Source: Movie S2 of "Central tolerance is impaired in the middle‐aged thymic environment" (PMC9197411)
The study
The authors put labelled mouse thymocytes onto live thymic slices from young (1-month-old, 1MO) or middle-aged (12-month-old, 12MO) mice, and use two-photon imaging and flow cytometry to test how the age of the thymic environment affects thymocyte migration and selection.

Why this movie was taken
It is the 12MO-slice example; a companion movie shows a 1MO slice. The slice, from a pCX-EGFP mouse, is green. Polyclonal CD4 single-positive thymocytes from 1MO mice (red, CMTPX dye) and 12MO mice (blue, Indo1AM dye) were added at least 1 h before imaging. Left panel: fluorescence. Right panel: the same field with cell tracks coloured by time. Maximum intensity projection through 40 µm (5 µm steps), stated as every 15 s for 15 min; the printed clock runs to about 16 min 18 s. Scale bar 100 µm. Slice age is not printed in the frames, and cortex and medulla are not labelled.

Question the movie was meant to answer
Where are young and middle-aged thymocytes located in a middle-aged thymus slice, and how do they move there?

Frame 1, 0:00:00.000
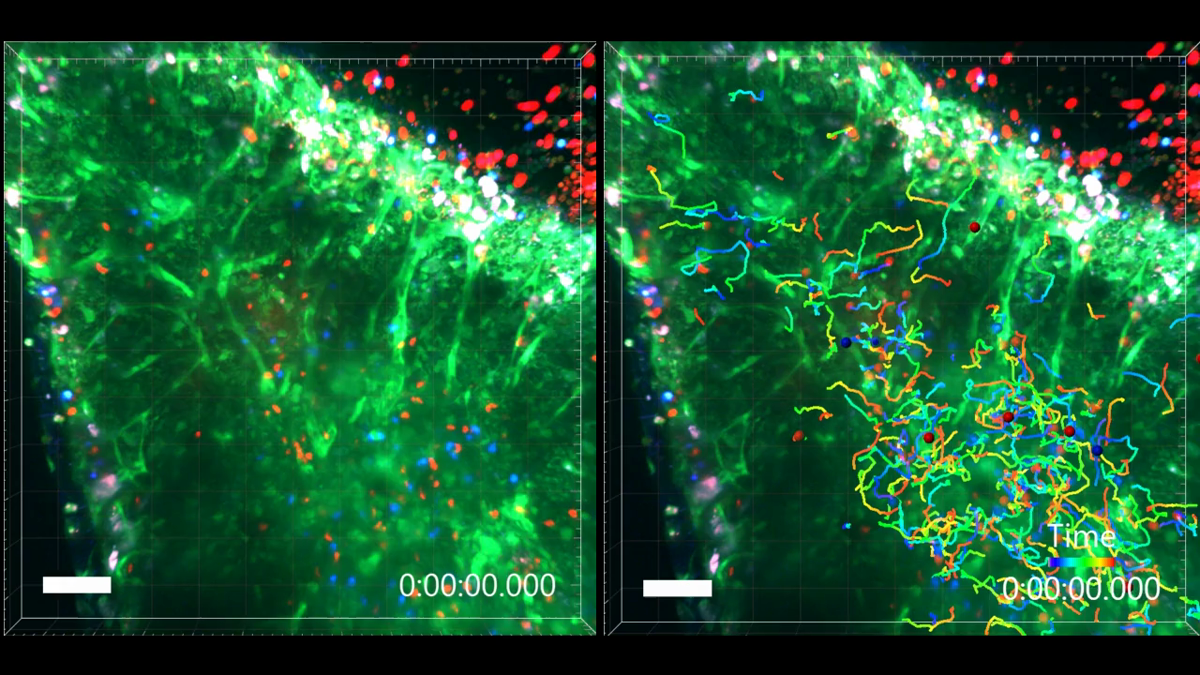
The thymus removes self-reactive T cells by making maturing thymocytes crawl through its stroma and test their receptors. Normally, positively selected CD4 single-positive cells follow chemokines, notably CCR7 ligands, from cortex to medulla, where they scan medullary epithelial and dendritic cells; strong self-recognition leads to death or regulatory T-cell fate. Here, CMTPX-labelled young and Indo1AM-labelled middle-aged CD4 cells share one 12MO EGFP slice, so differences between donors would point to the thymocyte, while comparison with the 1MO slice tests the environment.

After at least an hour, both donor populations have already entered and distributed unevenly. They gather in an interior zone of brighter, irregular EGFP stroma, probably medulla, and are sparse in the darker, probably cortical, tissue beneath the capsule-like margin. Elongated EGFP strands crossing that tissue may be vessels or fibroblastic septa. Many CMTPX-labelled cells lie beyond the tissue edge and have apparently not entered; cells along the margin bright in several channels are probably autofluorescent or dying and cannot be assigned to a donor.

The tracks already display the coming movie: dense, winding paths fill the interior zone, consistent with local scanning, with fewer paths outside it. One still frame cannot itself show motility or selection.

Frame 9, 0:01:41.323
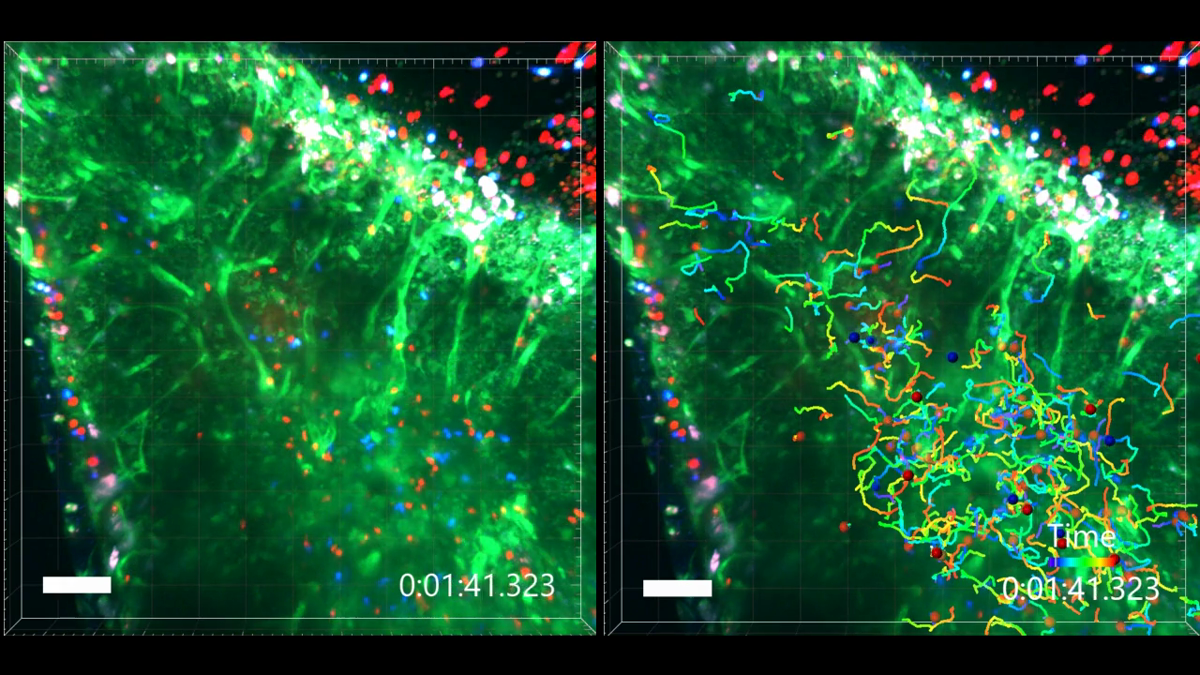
Thymocytes from both donor ages are actively crawling through the interior, probably medullary, zone. Individual CMTPX- and Indo1AM-labelled cells change places over about 100 s, while the EGFP strands and margin hold still, so the slice is not simply drifting. Movement is not uniform: some cells shift by only about a cell length, others rearrange more. The two donor populations stay intermingled, and the interior accumulation neither disperses nor visibly grows, as expected if cells turn locally rather than stream in one direction.

This probably reflects amoeboid, actin-driven migration, with chemokine signals keeping cells in the zone while they sample antigen-presenting cells. Pauses could be antigen contacts, turns or obstruction; Indo1AM brightness here identifies the donor and is not a calcium readout.

Beyond the margin, labelled cells shift abruptly between neighbouring time points, which suggests passive motion in the medium. None can be followed across the edge, so the interval gives no evidence of new entry.

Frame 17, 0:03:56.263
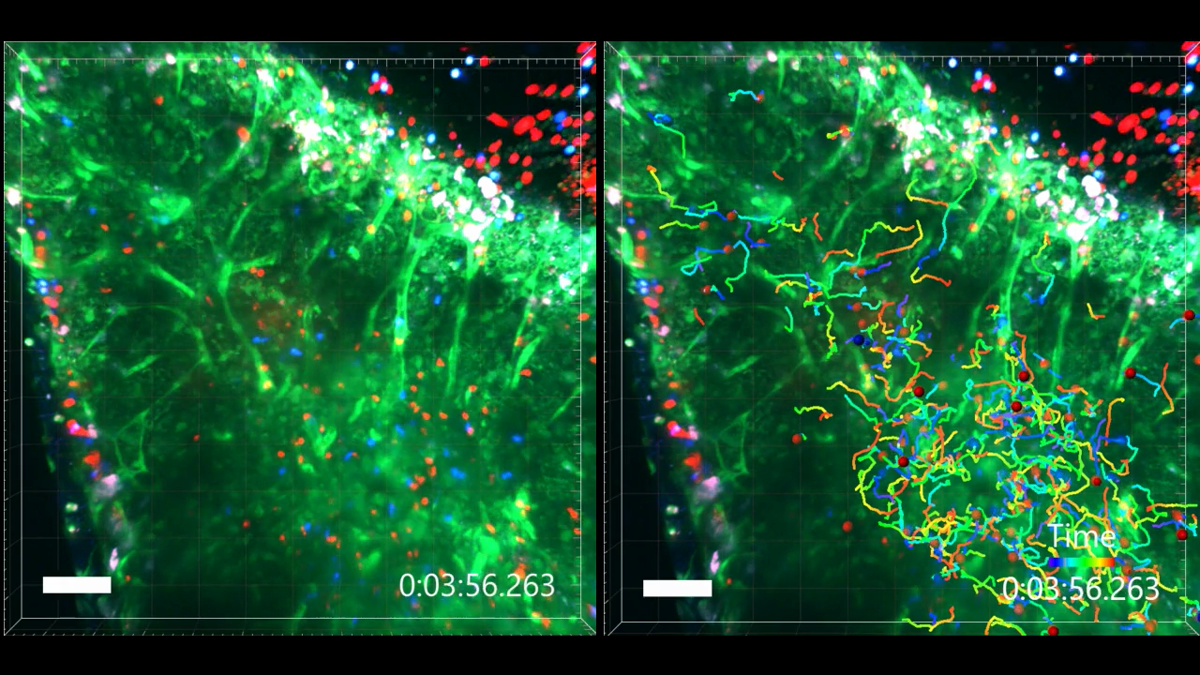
Thymocytes of both donor ages keep patrolling the interior, probably medullary, zone: another 135 s of crawling, at about 12 µm/min in either donor, reshuffles individual cells while the stroma stays fixed and the donors remain intermingled. This supports local scanning held by retention cues, which fits the CCR7-dependent medullary accumulation of mature CD4 cells known from other work (PMC10325719), although no chemokine is visible here.

Motility varies within a donor. At the upper tip of the zone two Indo1AM-labelled middle-aged cells creep toward each other until they almost touch, closing from about 25 to 12 µm, and another shifts only about 15 µm to end on an EGFP strand. Such slow cells could be held by antigen-presenting cells, confined by stroma or simply less healthy; a few do not establish a donor-age difference. In the probable cortex, by contrast, an Indo1AM-labelled cell sets off toward the capsule, covering about 20 µm in the last 50 s.

CMTPX-labelled cells collect along the lateral slice edge, but none can be followed entering the tissue. Tracking markers appear and vanish, so they do not count as arrivals.

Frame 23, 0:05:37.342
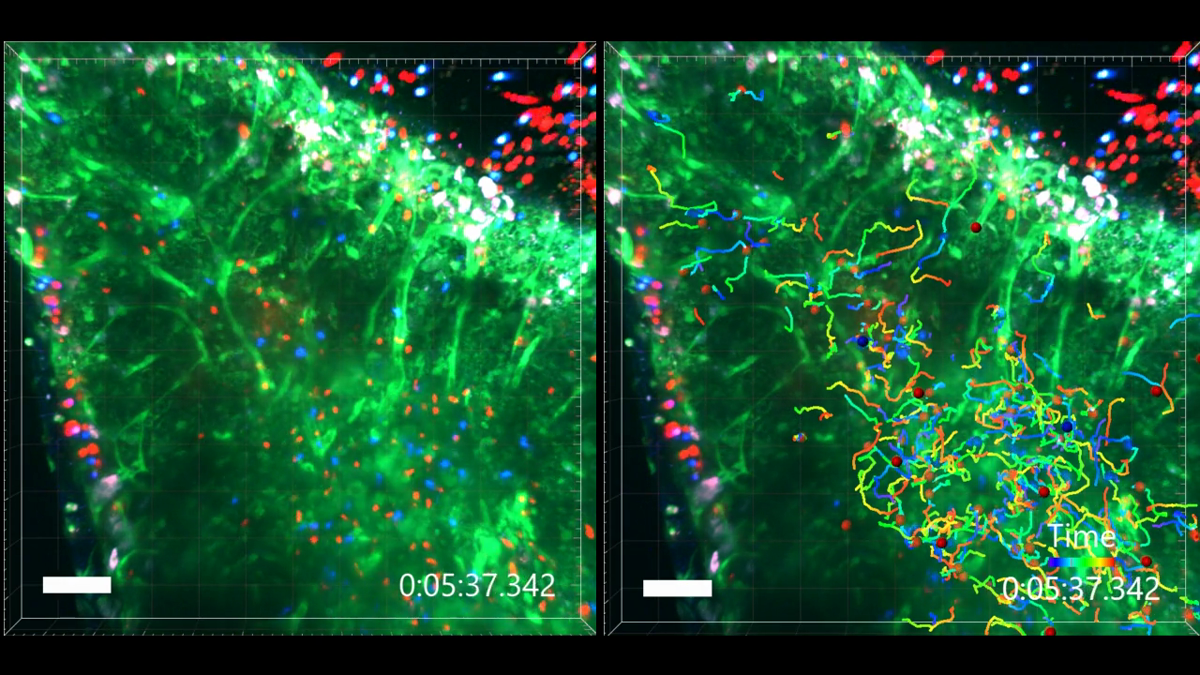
Thymocytes differ most clearly now in how persistently they crawl. At the flank of the interior zone, beside the lower end of an EGFP strand, one CMTPX-labelled cell travels roughly 45 µm in 100 s, keeping a steady heading for most of that time before turning in the last step. In the probable cortex, an Indo1AM-labelled cell continues its run toward the capsule, by about 25 µm. Such run-and-turn movement probably reflects a stable actin-rich leading edge that reorients at an obstacle, chemokine cue or cell contact. Long runs bring a cell to new antigen-presenting cells, while lingering allows longer sampling.

At the zone's upper tip the two Indo1AM-labelled cells that approached each other now lie so close that they mostly merge, and the tracked one moves only slightly. They may be touching or sharing a niche, though the projection could also stack them in depth. These few cells cannot establish a donor difference.

The interior crowd remains mixed and in place. Near the margin, a tracked cell stays put while its marker comes and goes, so it is not a new entry. Cells in the medium shift and smear together, consistent with passive drift during acquisition.

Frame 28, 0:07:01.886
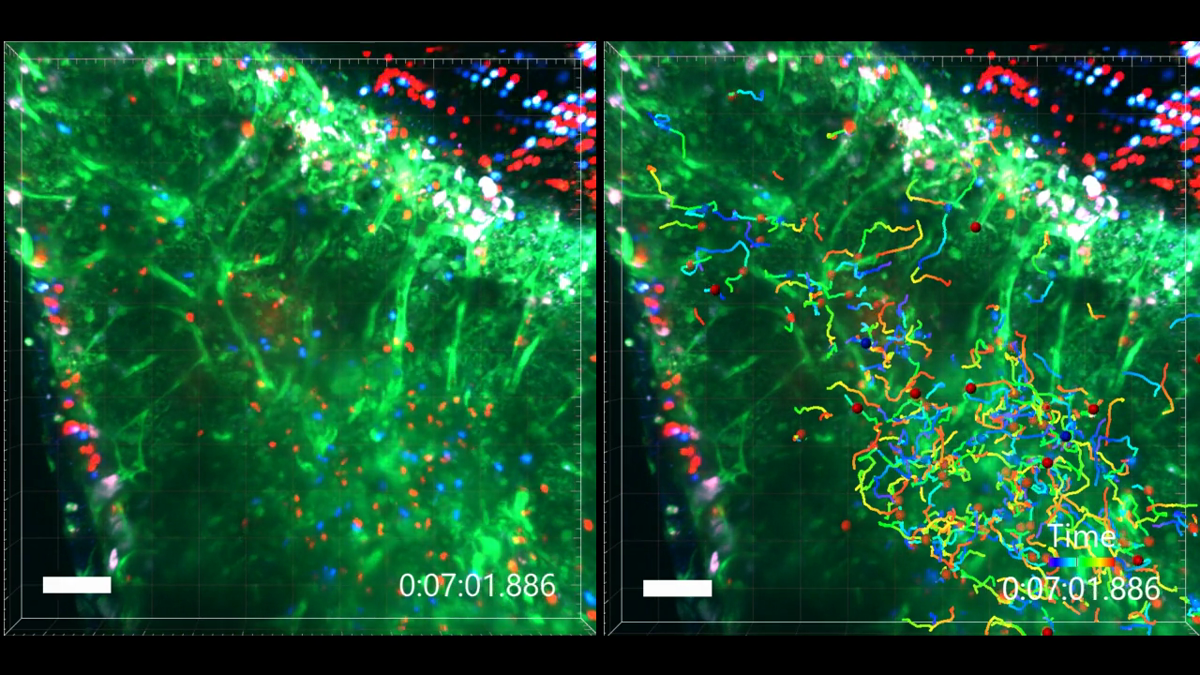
Individual thymocytes are alternating between holding position and crawling, and both donors include cells that hold. The fastest sustained mover is in the probable cortex: the Indo1AM-labelled cell heading for the capsule speeds up and covers about 40 µm in 85 s, roughly 30 µm/min. In the upper part of the interior, probably medullary, zone, two tracked CMTPX-labelled cells barely move: one for the full 85 s, the other for about 70 s. At the zone's tip the pair of Indo1AM-labelled cells stays together, shifting slightly around each other. Deeper in, another Indo1AM-labelled cell advances slowly, by about 15 µm away from the capsule. Lingering is therefore not peculiar to middle-aged cells.

In other thymic-slice studies, encounter with a strong self-ligand raises calcium and arrests thymocytes (PMC3660248). That could explain these pauses, but no antigen-presenting cell is resolved here, and crowding or poor health remain possible.

The zone as a whole keeps its mixed population and position, consistent with local scanning. Outside the tissue, cells suddenly appear as repeated rows, probably because they drifted during the z-stack, so their numbers there say nothing about entry.

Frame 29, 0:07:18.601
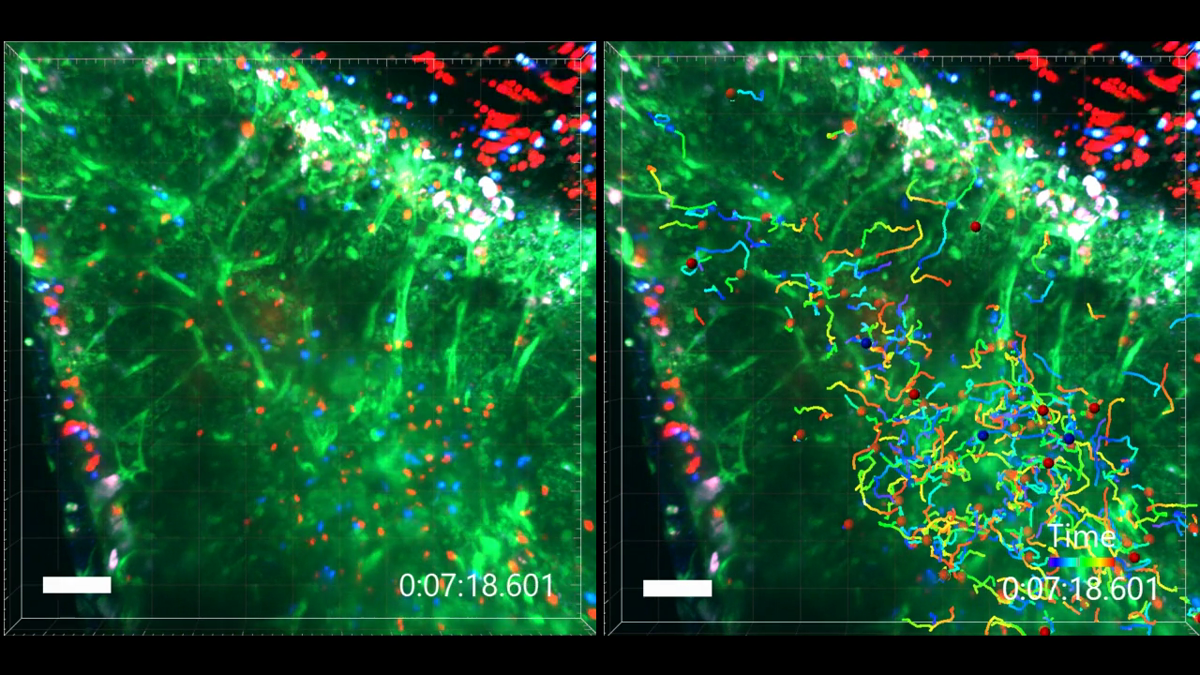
Thymocytes in the interior, probably medullary, zone keep up the same local patrol. This interval is only about 17 s, roughly one imaging step, and at typical thymocyte speeds known from other slice work (around 10 µm/min) a cell would crawl less than its own length. That fits what the tracks show: the Indo1AM-labelled cell deep in the zone edges on by about 5 µm, and a CMTPX-labelled cell in the lower part of the zone shifts about as far, if marker colour follows dye. The Indo1AM-labelled cell at the zone's tip and CMTPX-labelled cells in its upper part remain in place, so some of these pauses probably now last over a minute, though a single step cannot separate antigen contact from slow crawling.

The crowd stays mixed and the stroma fixed. Several tracking markers appear or vanish between these time points, which does not show arrival or death. In the medium, CMTPX-labelled cells smear into clumps, again probably passive drift.

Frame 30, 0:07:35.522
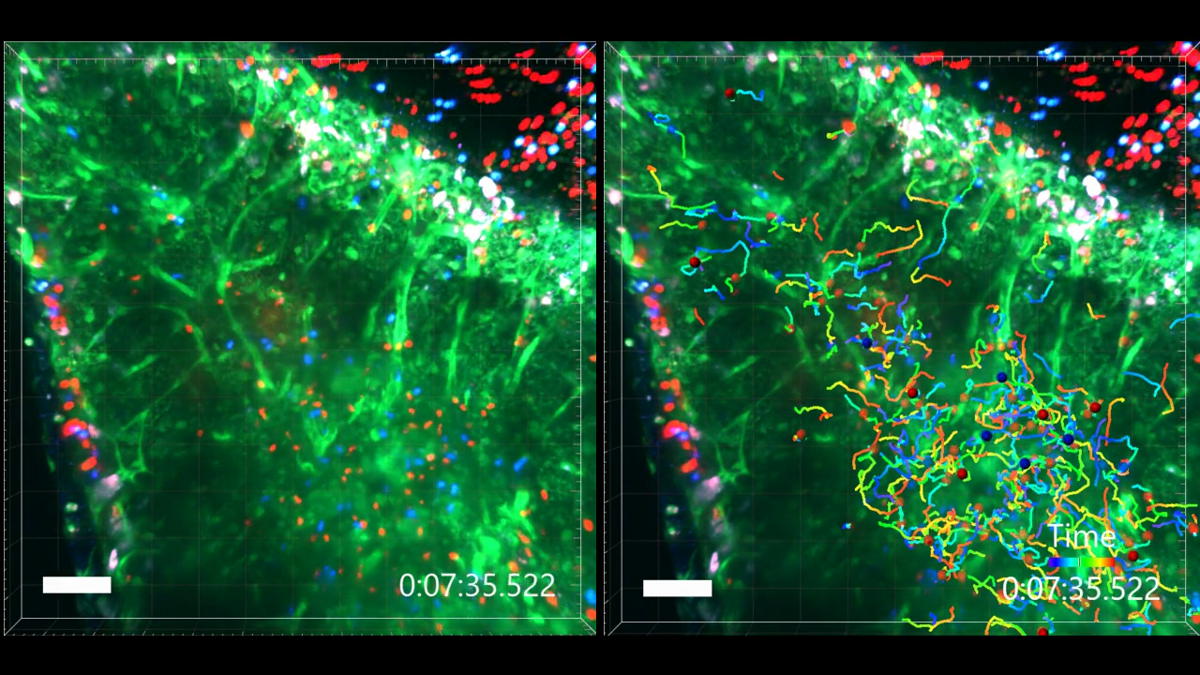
Thymocytes outside the interior, probably medullary, zone can be highly motile too. In the probable cortex beneath the capsule, the outward-running Indo1AM-labelled cell moves roughly 15–20 µm in 17 s, while similarly labelled neighbours barely shift. It has now come about 100 µm closer to the capsule over four and a half minutes, with only brief hesitations. Thymocytes therefore do not all travel inward; this one may be exploring along stroma or responding weakly to medullary cues, though a single middle-aged cell cannot show an age effect.

Within the interior zone, local patrol continues: tracked cells shift by up to about 5 µm, and the Indo1AM-labelled pair at the tip still holds its place, consistent with prolonged contact or confinement.

The CMTPX-labelled cell tracked just beneath the margin loses its marker but remains visible at the same spot, so it has neither left nor died. Cells in the medium rearrange abruptly, again probably by drift.

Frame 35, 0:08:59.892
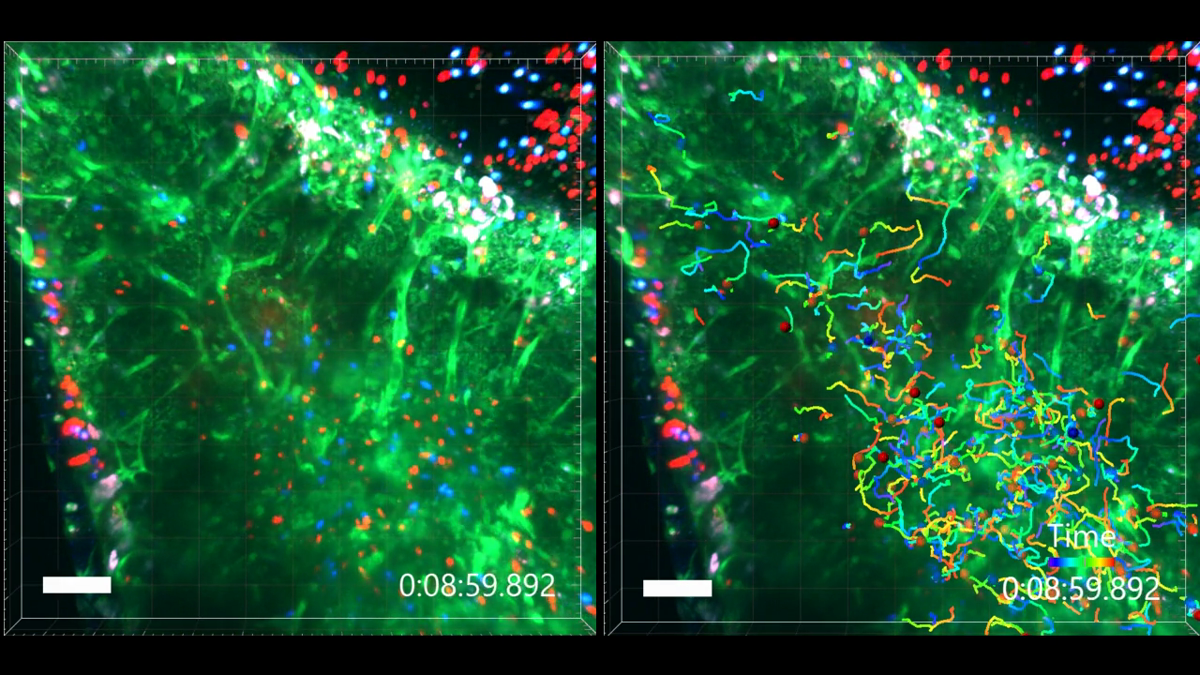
Thymocytes keep switching between crawling and holding position, and where a cell sits does not predict which it does. Just below a large EGFP strand, a tracked Indo1AM-labelled cell starts slowly, then travels about 20 µm over roughly 50 s, sideways across the top of the interior, probably medullary, zone. Nearby, two tracked CMTPX-labelled cells shift by no more than about 7 µm in 84 s. Young cells can therefore be the lingering ones, whether through antigen contact, crowding or poor health. At the zone's tip the two Indo1AM-labelled cells, in apparent contact for nearly five minutes, begin to part in the last step.

In the probable cortex, the outward-running Indo1AM-labelled cell advances another 25 µm in about 67 s, then stops just inside the capsule, where it overlaps a similarly labelled neighbour; its whole run came to about 125 µm. A second Indo1AM-labelled cell also moves outward, by about 25 µm. A CMTPX-labelled cell there holds for about 50 s, while another steps forward and then slows. Such cells probably explore intermittently rather than steadily seeking or leaving the medulla. The interior crowd stays mixed and in place.

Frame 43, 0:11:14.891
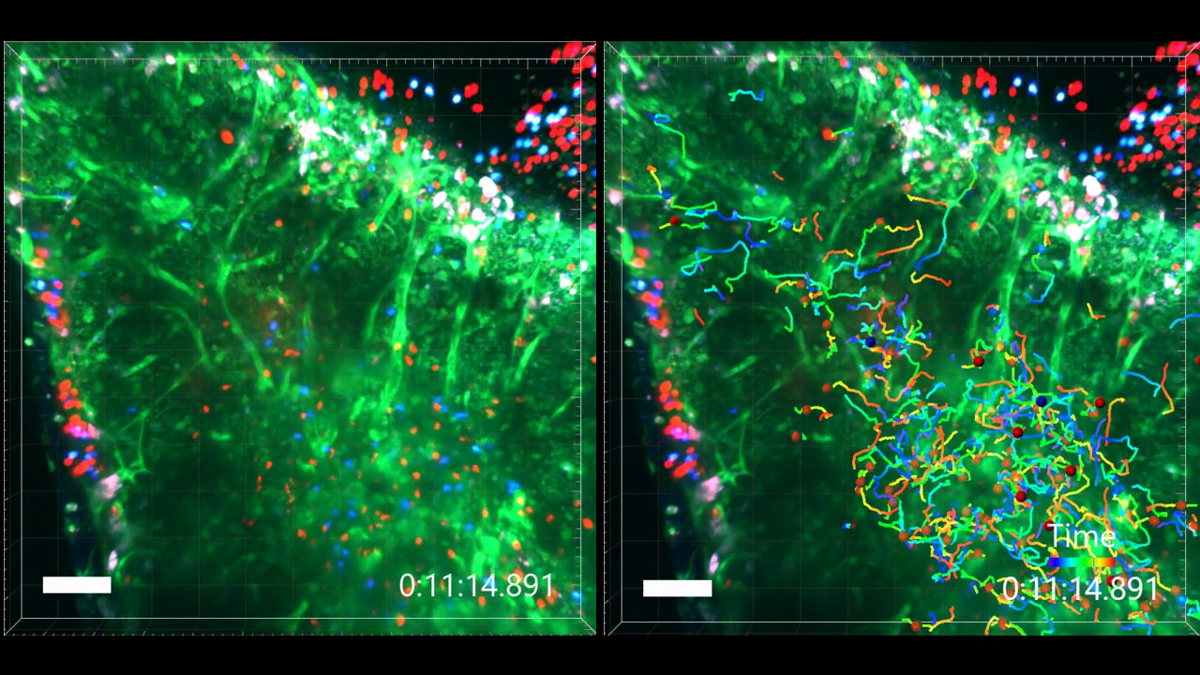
Thymocytes of both donors continue to mix long pauses with slow crawling, and some pauses now look sustained. At the flank of the interior, probably medullary, zone, a tracked CMTPX-labelled cell stays within a few micrometres for the full 135 s. At the zone's tip one of the two Indo1AM-labelled cells also stays, while its former partner moves off toward the capsule, widening the gap from about 12 to 24 µm; their long association was therefore reversible. Below the large EGFP strand, another Indo1AM-labelled cell creeps about 10–15 µm deeper over the last minute or so. Strong antigen receptor signalling could arrest cells for minutes, but confinement or poor health would look the same.

In the probable cortex, an Indo1AM-labelled cell between EGFP strands crawls roughly 30 µm toward the margin, while a tracked CMTPX-labelled cell farther along edges about 10–15 µm sideways. Where the long outward run ended, just inside the capsule, one Indo1AM-labelled cell remains and slips back inward by about 15 µm. Cortical cells can therefore head either way, suggesting local exploration rather than a uniform inward pull. The interior crowd remains mixed and in place.

